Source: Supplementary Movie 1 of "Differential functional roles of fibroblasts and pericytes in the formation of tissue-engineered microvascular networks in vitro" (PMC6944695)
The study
The authors suspend human endothelial cells (derived from cord blood endothelial colony forming cells) in fibrin gel inside a microfluidic chamber, alone or with human lung fibroblasts or placental pericytes, and compare the microvascular networks that form. The gel channel (1.3 mm wide) lies between two media channels and opens to them through pores.

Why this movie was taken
It is a flow test of a device with endothelial cells and lung fibroblasts grown together. High intensity fluorescent beads, 2 µm across, were introduced into the channels and filmed by time-lapse on an inverted fluorescence microscope. There is one panel, shown in red on a dark background. In the paper the endothelial cells usually express mCherry (red); the text does not say which colour the beads are or whether cells and beads share this channel. Fast objects may appear as streaks within one exposure. Age of the culture, frame interval and scale are not given, and no clock or scale bar is seen in the first and last frames.

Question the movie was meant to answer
What do the beads do in the network, where do they go, and does this differ between regions or over time?

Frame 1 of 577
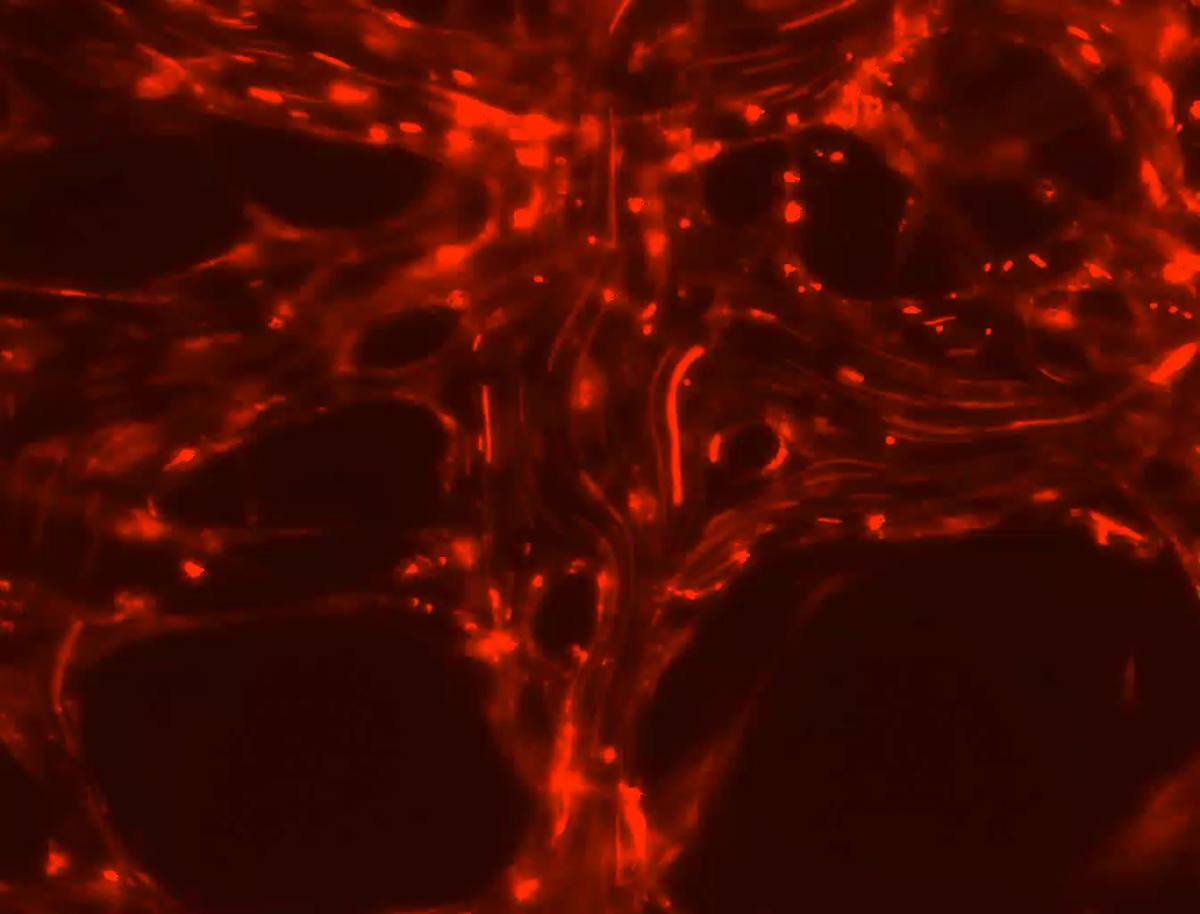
Endothelial cells in this gel have joined into a branched microvascular network with lung fibroblasts as their support. In other microvascular network cultures, lung fibroblasts secrete angiogenic growth factors and stabilise the vessels (PMC10959556). If the lumens connect through the pores to the media channels, a pressure difference between those channels should drive medium through them. Beads 2 µm across test this: they are small enough to ride the stream, but probably too large to cross an intact endothelium or move freely through fibrin.

The network already appears open and perfused. Long, smooth streaks, most likely beads moving during the exposure, curve around the dark islands of gel and crowd together in the trunk between the two largest islands. Neighbouring streaks run nearly parallel, as expected of laminar flow, and their differing lengths suggest a range of speeds, though one frame cannot give direction. The large islands contain almost no beads, so the lumens seem to be holding them in.

Compact bright spots and clumps sit along island borders and at junctions; these may be slow or adhered beads, or beads taken up by cells. The diffuse glow outlining the vessels could be endothelial mCherry or out-of-focus beads. Later frames should separate moving from trapped beads.

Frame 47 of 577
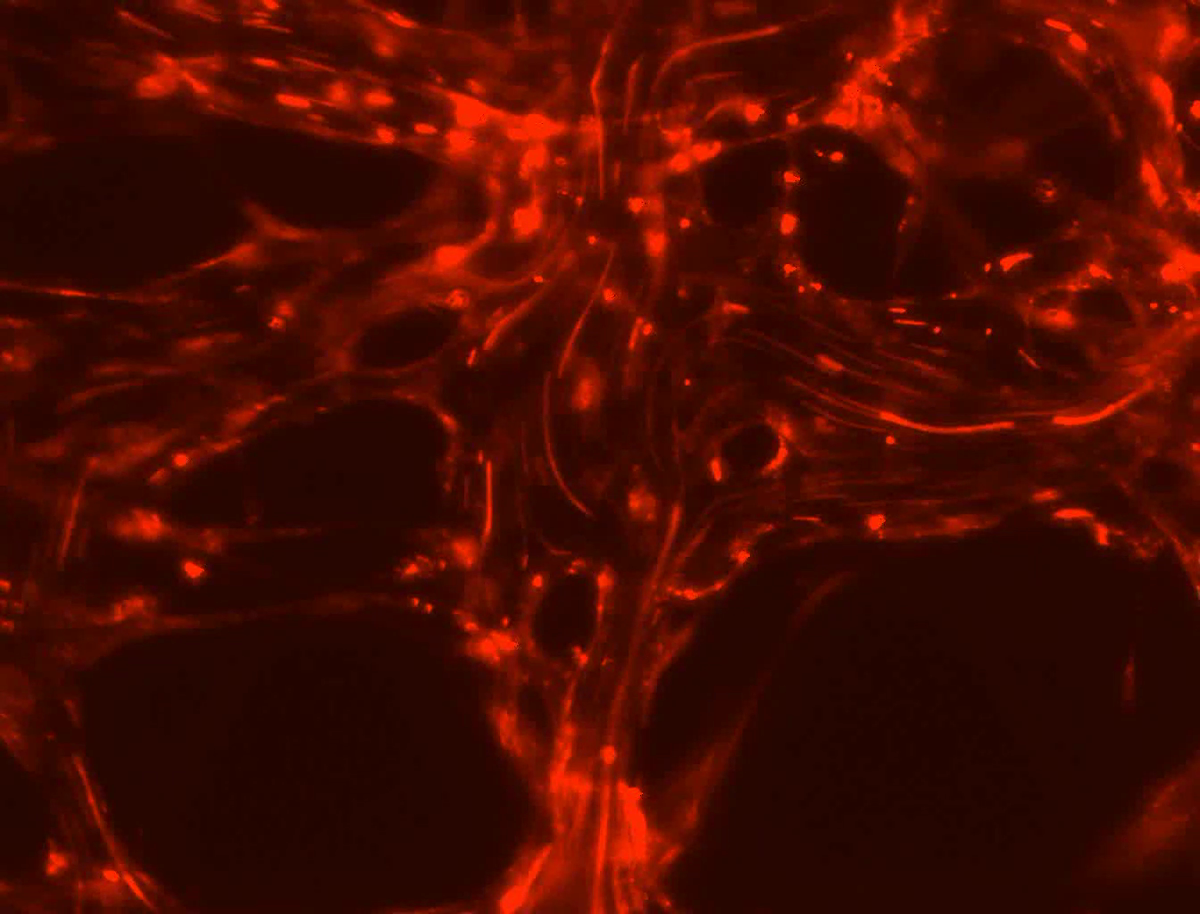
The network is carrying beads through connected lumens, and the direction of flow can now be inferred. The movie holds each picture for many frames, so this interval amounts to one new exposure. In it nearly all the long streaks have been replaced, while the vessel outlines and many compact spots have not moved, which separates beads in transit from beads that are stuck or taken up by cells. Several new streaks begin close to where old ones ended: above and below the upper junction, beside the left-hand gel islands and at the neck, where the bright bead beside the small round island has passed on toward the trunk. If each pair is one bead, flow runs from the vessels above the upper junction into the trunk between the two large islands.

Speed differs by region. Beads in the central path leave long streaks, whereas those beside the small round islands creep only slightly, probably because shear slows fluid near walls and in low-flow side paths. In the right-hand branch, slow bodies and bright streaks alike shift inward, so it probably feeds the centre too. At the far left, a bright streak is followed by one farther down beside the lower left island, a first sign of a separate drainage path. The large islands still exclude beads, with no sign of leakage.

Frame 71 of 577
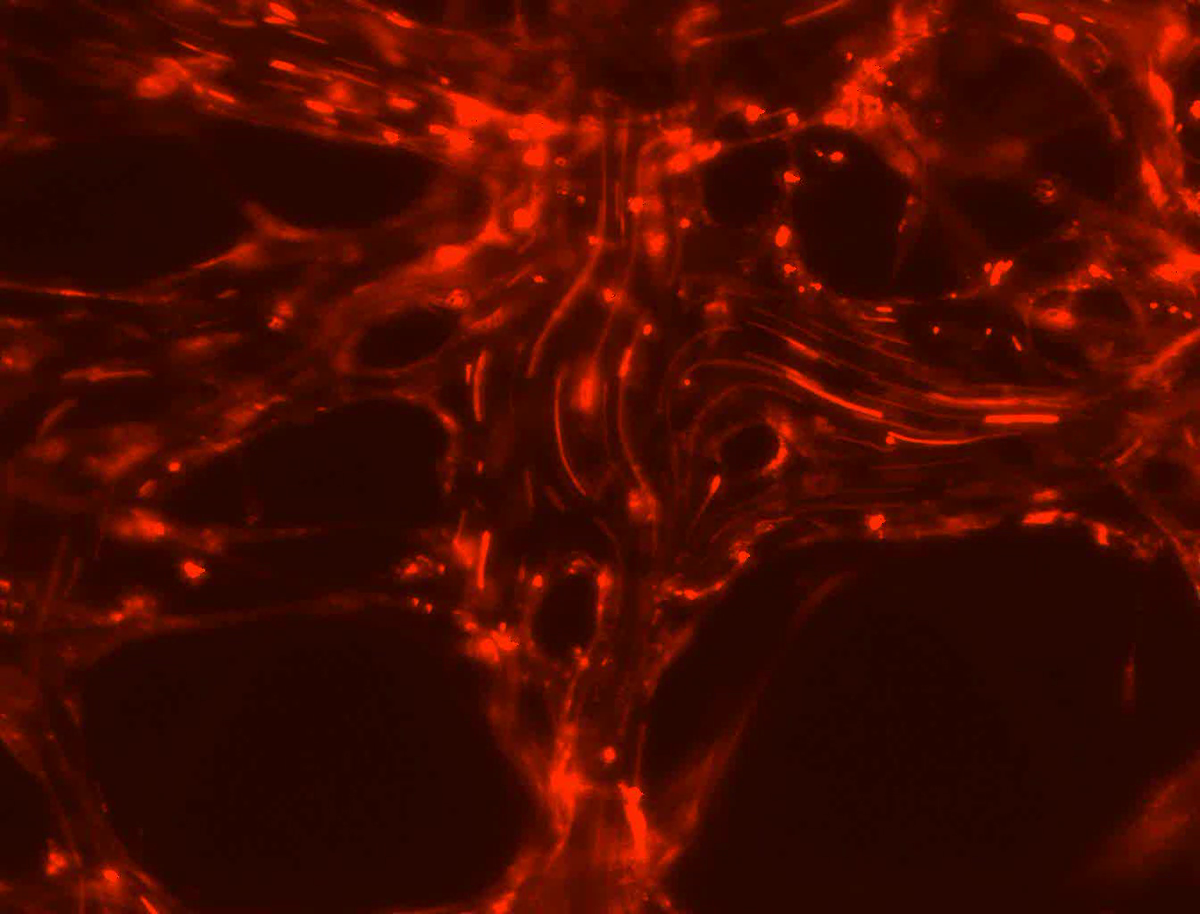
Flow in the right-hand branch clearly runs inward toward the central junction. Only one new exposure separates these frames, yet two bright streaks in that branch have each been replaced by one that starts where the old one ended, closer to the centre. Slower beads above them and along the lower wall shift the same way. The streamlines arch over the small round island and bend toward the trunk, and the bead beside that island has crept in that direction. In the central path, new streaks again start where old ones ended, supporting the earlier inference.

Beads in the upper-left vessel also advance toward the junction, so several vessels probably feed the trunk, which would act as a collecting outlet toward lower pressure. The trunk itself holds far fewer bright streaks now, more likely because beads arrive unevenly than because flow stopped, since its feeders still move.

Many compact spots on the island borders stay put, but not all: a clump beside the upper island and a body on that island's right-hand side have both crept a short way. These are probably slow material near walls or in weak side paths. The large islands remain bead-free.

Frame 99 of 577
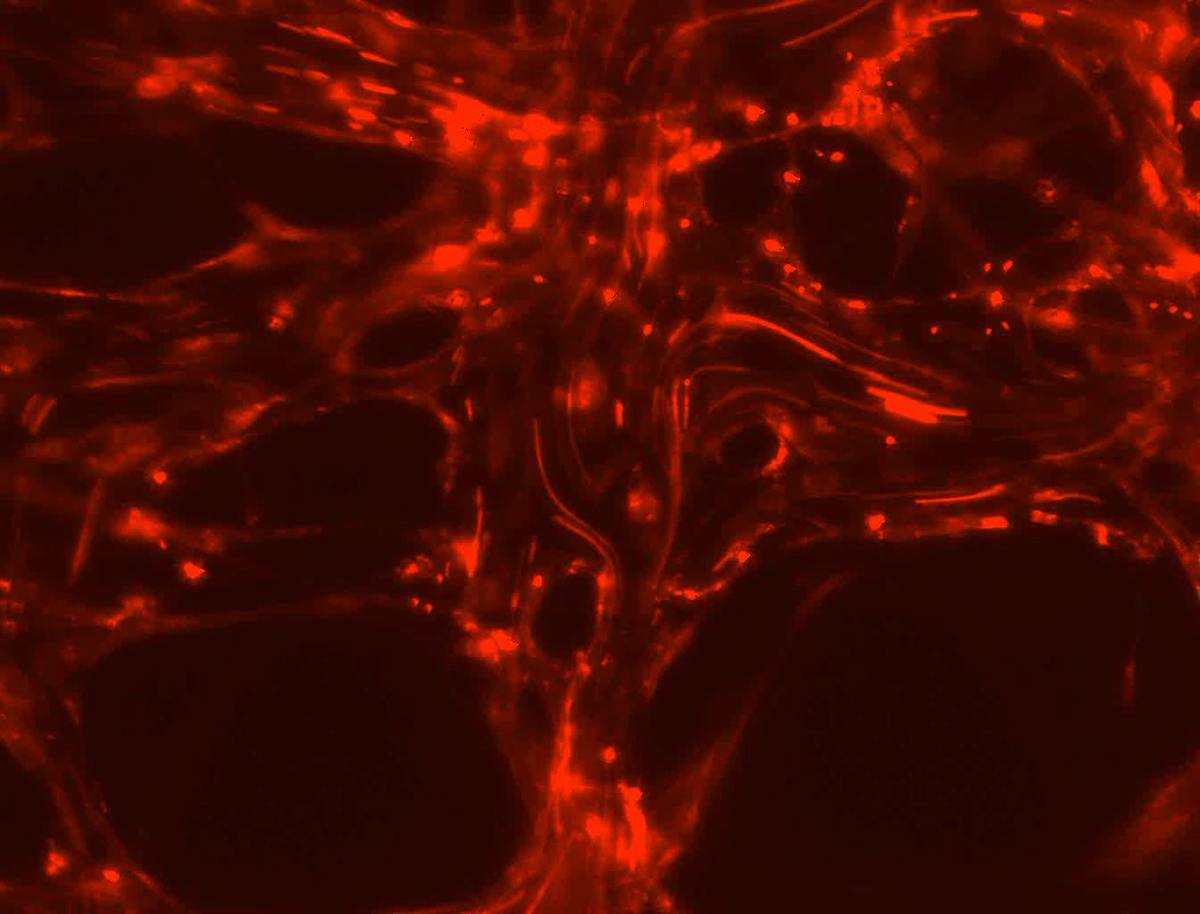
The right-hand branch drains steadily into the central trunk, but beads within it travel at different speeds. Two new exposures fall in this interval. A thick, bright body appears three times in line, each streak starting near where the last ended, yet the streaks shorten by about a quarter, so it slows as it moves inward. A longer streak just above it, probably a faster bead or beads, starts behind it and by the second exposure lies alongside with its front ahead. A brighter neighbour passes over the small round island, and the next streaks turn down toward the trunk. The longer ones there suggest beads speed up where inflows merge.

Speed falls toward the vessel wall: a bead along the border of the large right-hand island advances inward only about half as far per exposure as the thick body, and about a quarter as far as its faster companion. This fits laminar flow, where drag at the endothelium slows nearby fluid.

Some compact material on the island borders also creeps: one body slides along the upper island's right-hand side, and the clump beside that island shifts slightly. Other spots remain fixed. The large islands still exclude beads.

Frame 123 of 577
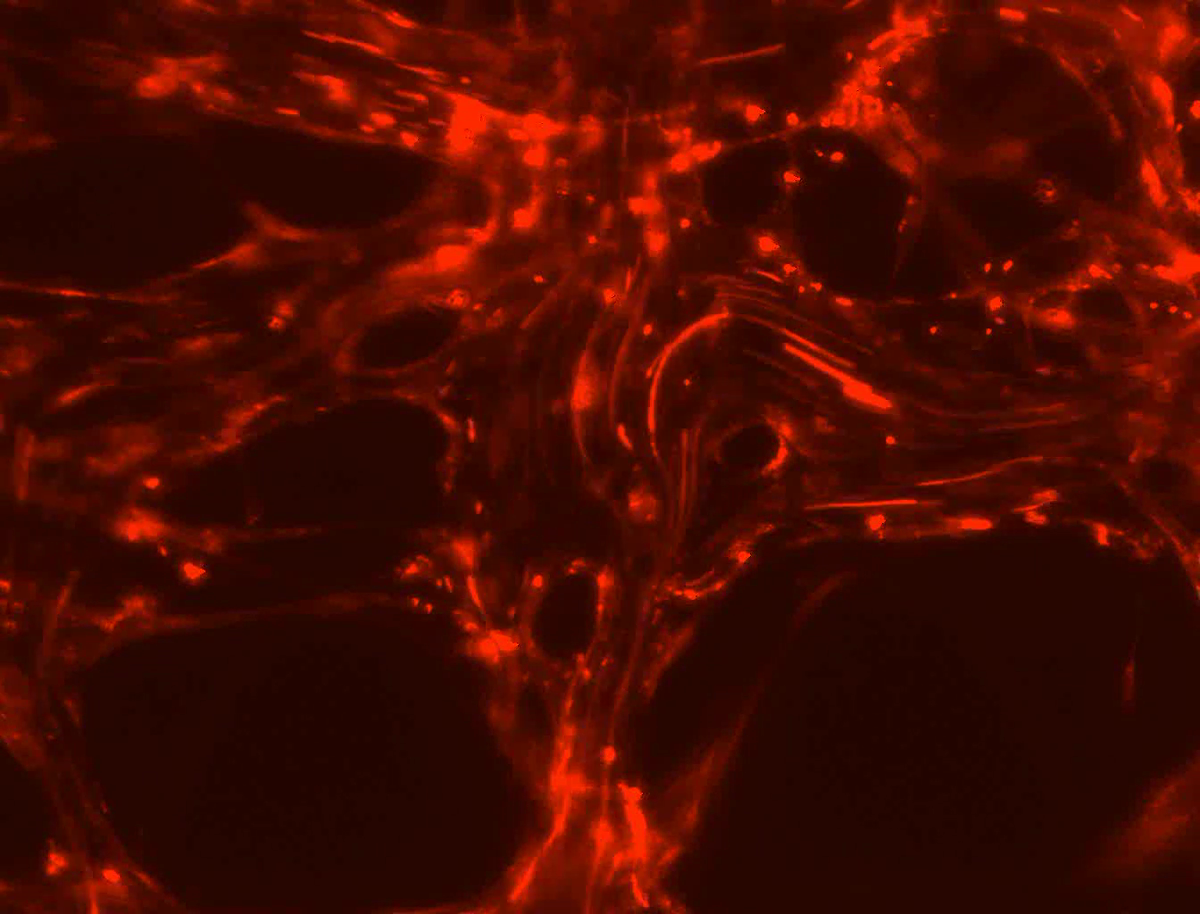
Flow from the right-hand branch turns directly into the trunk, which until now was inferred from separate streaks. The bright bead that passed over the small round island has rounded the bend: its new streak starts where the last one ended and curves down toward the trunk at similar length, so it is not noticeably slowed by the corner. Behind it, the slow bright body and its faster companions draw apart: the body advances less than half as far as the thin streaks that now lead it, so they shared a stretch of the branch without sharing a speed. Along the lower wall, a bead in mid-stream jumps about a full streak length inward, while one beside the endothelium barely moves.

The trunk again carries long streaks, which fan apart at its lower end, supporting uneven bead arrival over stopped flow.

At the far left, another streak is followed by one farther along, heading down beside the lower left island. This supports a second drainage path, parallel to the trunk. The islands still hold no moving beads.

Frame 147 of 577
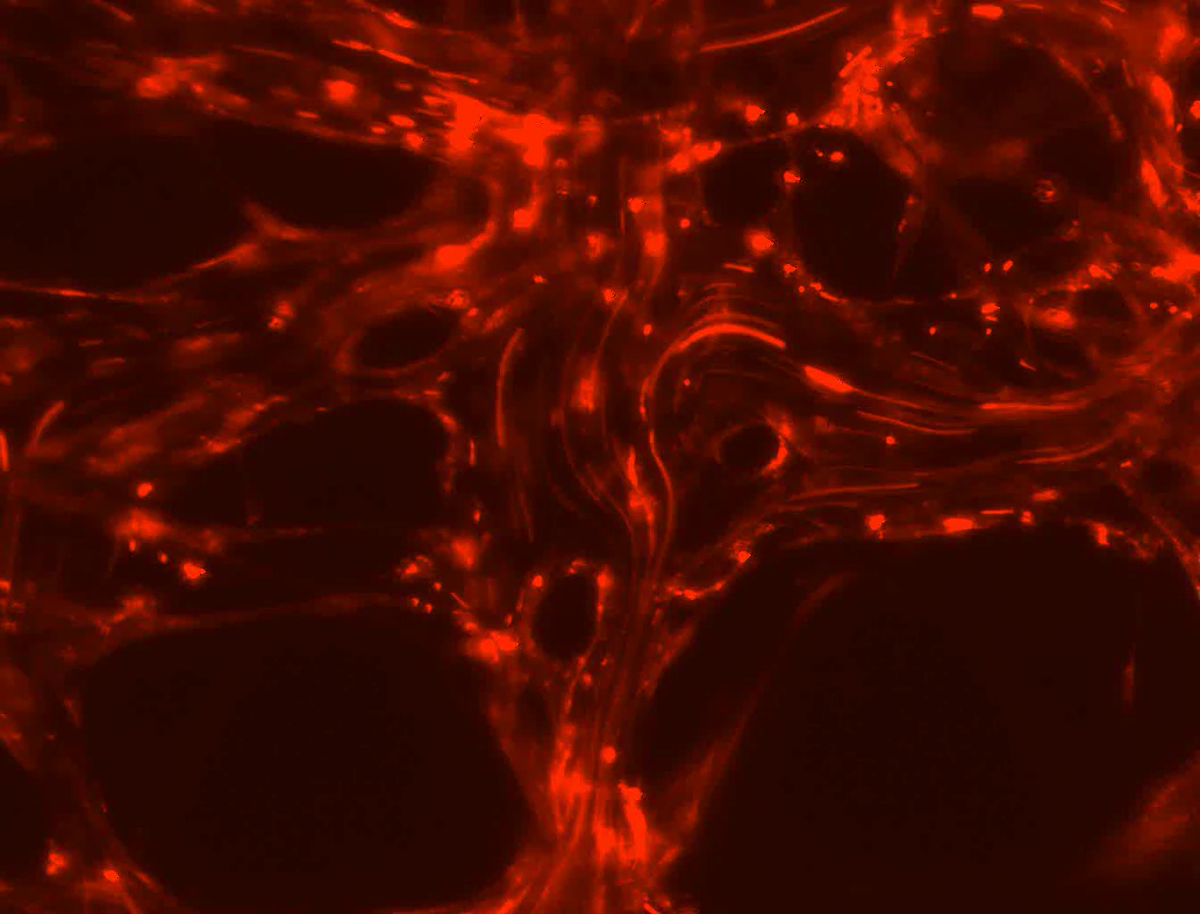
Beads from the right-hand branch and the upper junction now flow side by side into the narrow neck above the trunk. The bright bead last seen rounding the bend has gone on past the small round island: its new streak begins where the last one ended and follows an S-shaped path into the neck. Behind it, the faster beads that had drawn ahead of the slow body have swept around the same bend. On the junction side, several streaks also pick up where old ones stopped and curve to the same neck. The two streams converge without visibly crossing, as expected of laminar flow, where fluids merge with little mixing.

Not everything in the right-hand branch moves together. The slow bright body advances only about a third as far as the nearby beads, which supports a slower clump travelling among faster beads. Along the lower wall, the bead beside the endothelium again creeps while mid-stream beads advance a full streak.

At the far left, another streak continues downward, supporting the second drainage path. The large islands remain bead-free.

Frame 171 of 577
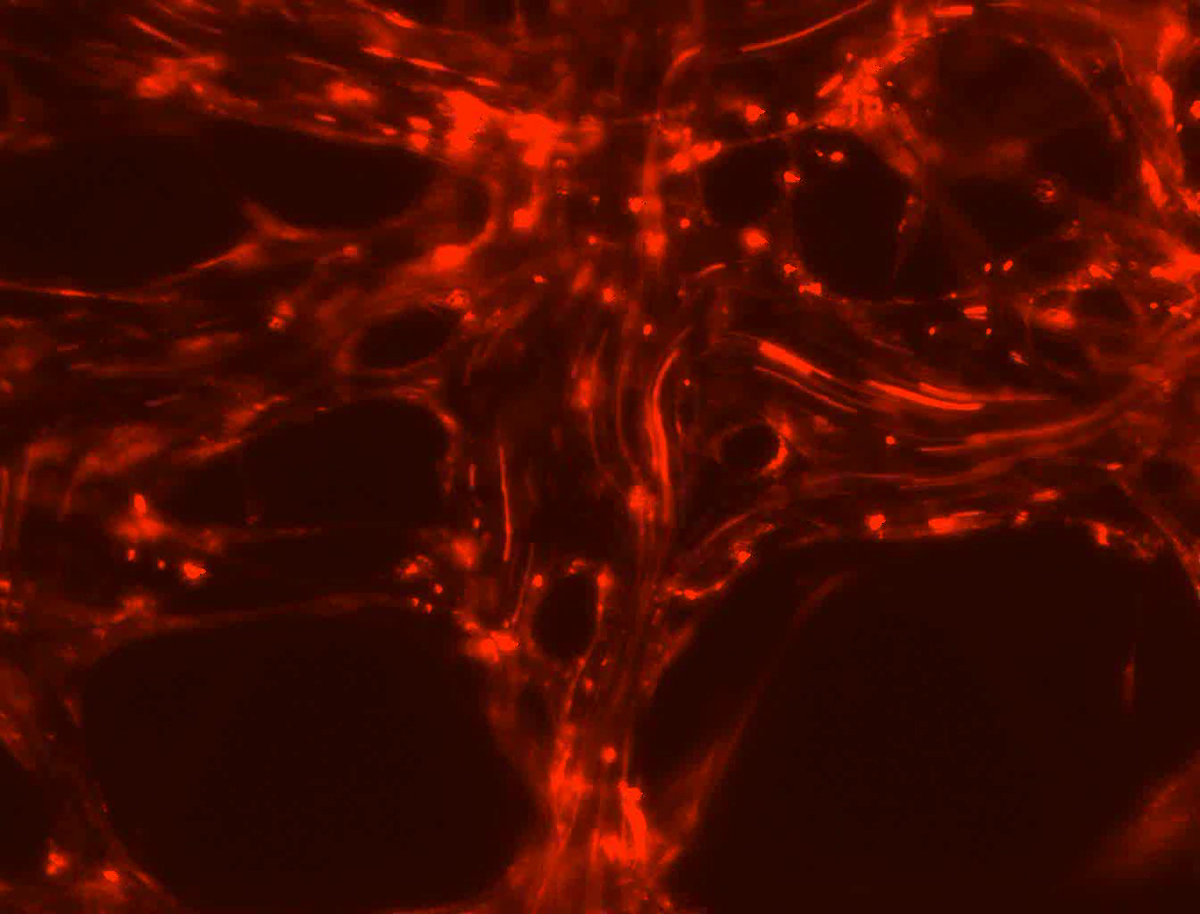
Flow divides around small gel islands and rejoins beyond them, so the trunk is fed by several parallel lumens. Below the small round island, a streak along the lower part of the right-hand branch is replaced by fainter ones curving beneath the island toward the neck, while the bright beads that went over its top now descend toward the same neck. On the junction side, a long streak starts where the last ended and runs down toward the left of the small oval island, with another entering the gap beside it. Such pillar-like islands, probably left where endothelial tubes fused, give beads alternative routes.

The slow bright body in the right-hand branch again advances only about a third as far as its neighbours, and a faster streak behind it is closing the gap. This supports a clump dragging near a wall, or at another depth. Its steady pace suggests unchanged flow. Beads along the lower wall still barely move, and the large islands remain free of moving beads.

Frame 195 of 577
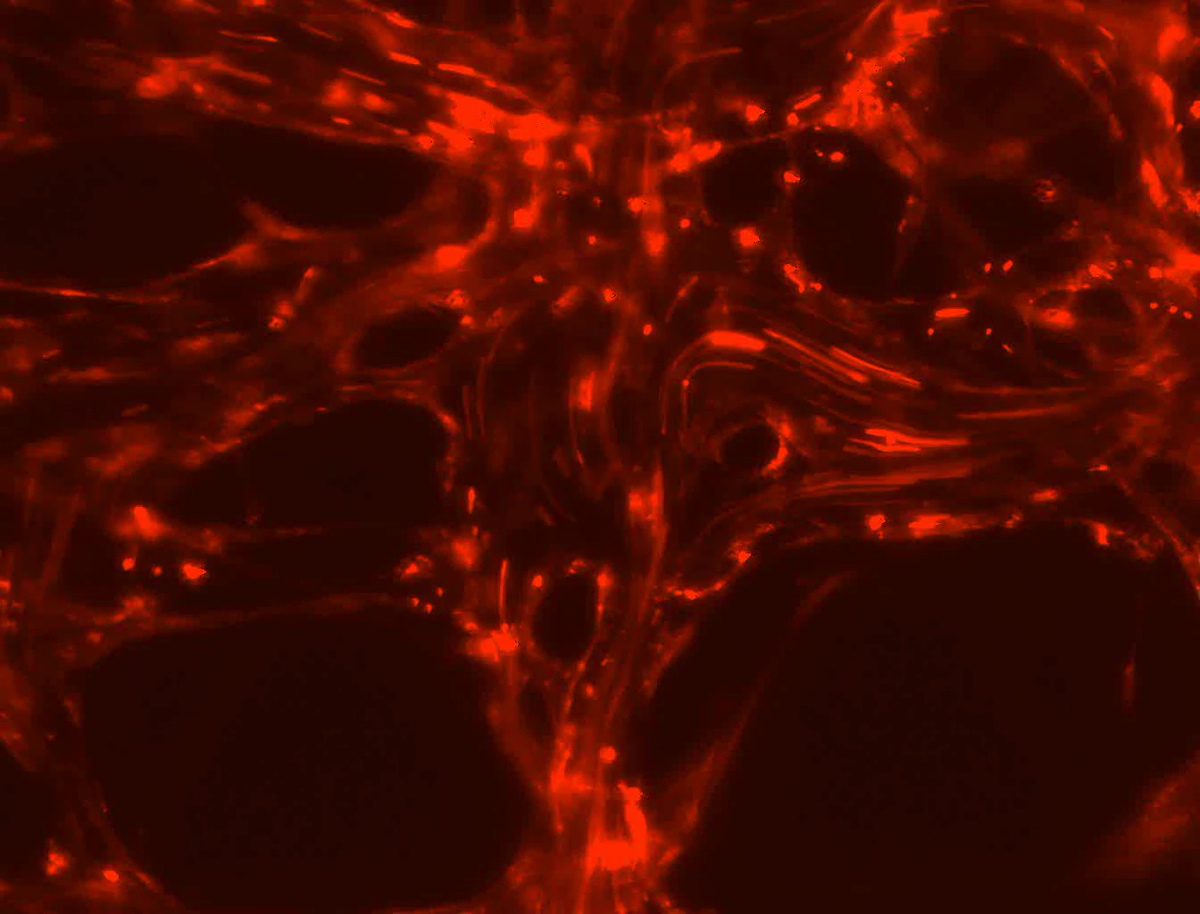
The inner and outer lanes of the bend from the right-hand branch carry beads at different speeds. One new exposure falls in this interval. The slow bright body has started over the small round island, advancing about half as far as its faster neighbours. The quicker streak behind has probably caught up and now lies just upstream of it. Closer to the island, fainter beads that trailed below the body have already swept round the bend toward the neck. That supports a clump slowed by drag near the outer wall, or at another depth.

Fresh beads keep arriving: several short parallel streaks, probably a loose group, now cross the middle of the branch. The bright beads last seen descending from the bend have reached the neck, where their streak starts close to where the last one ended and runs down toward the trunk.

Speed also changes along a single path. Left of the small oval island, a streak begins where the long one ended but is only about three-fifths as long, so that bead probably slowed near the wall or in a side passage carrying less flow. Beads along the lower wall still creep or stay fixed, and the large islands remain free of moving beads.

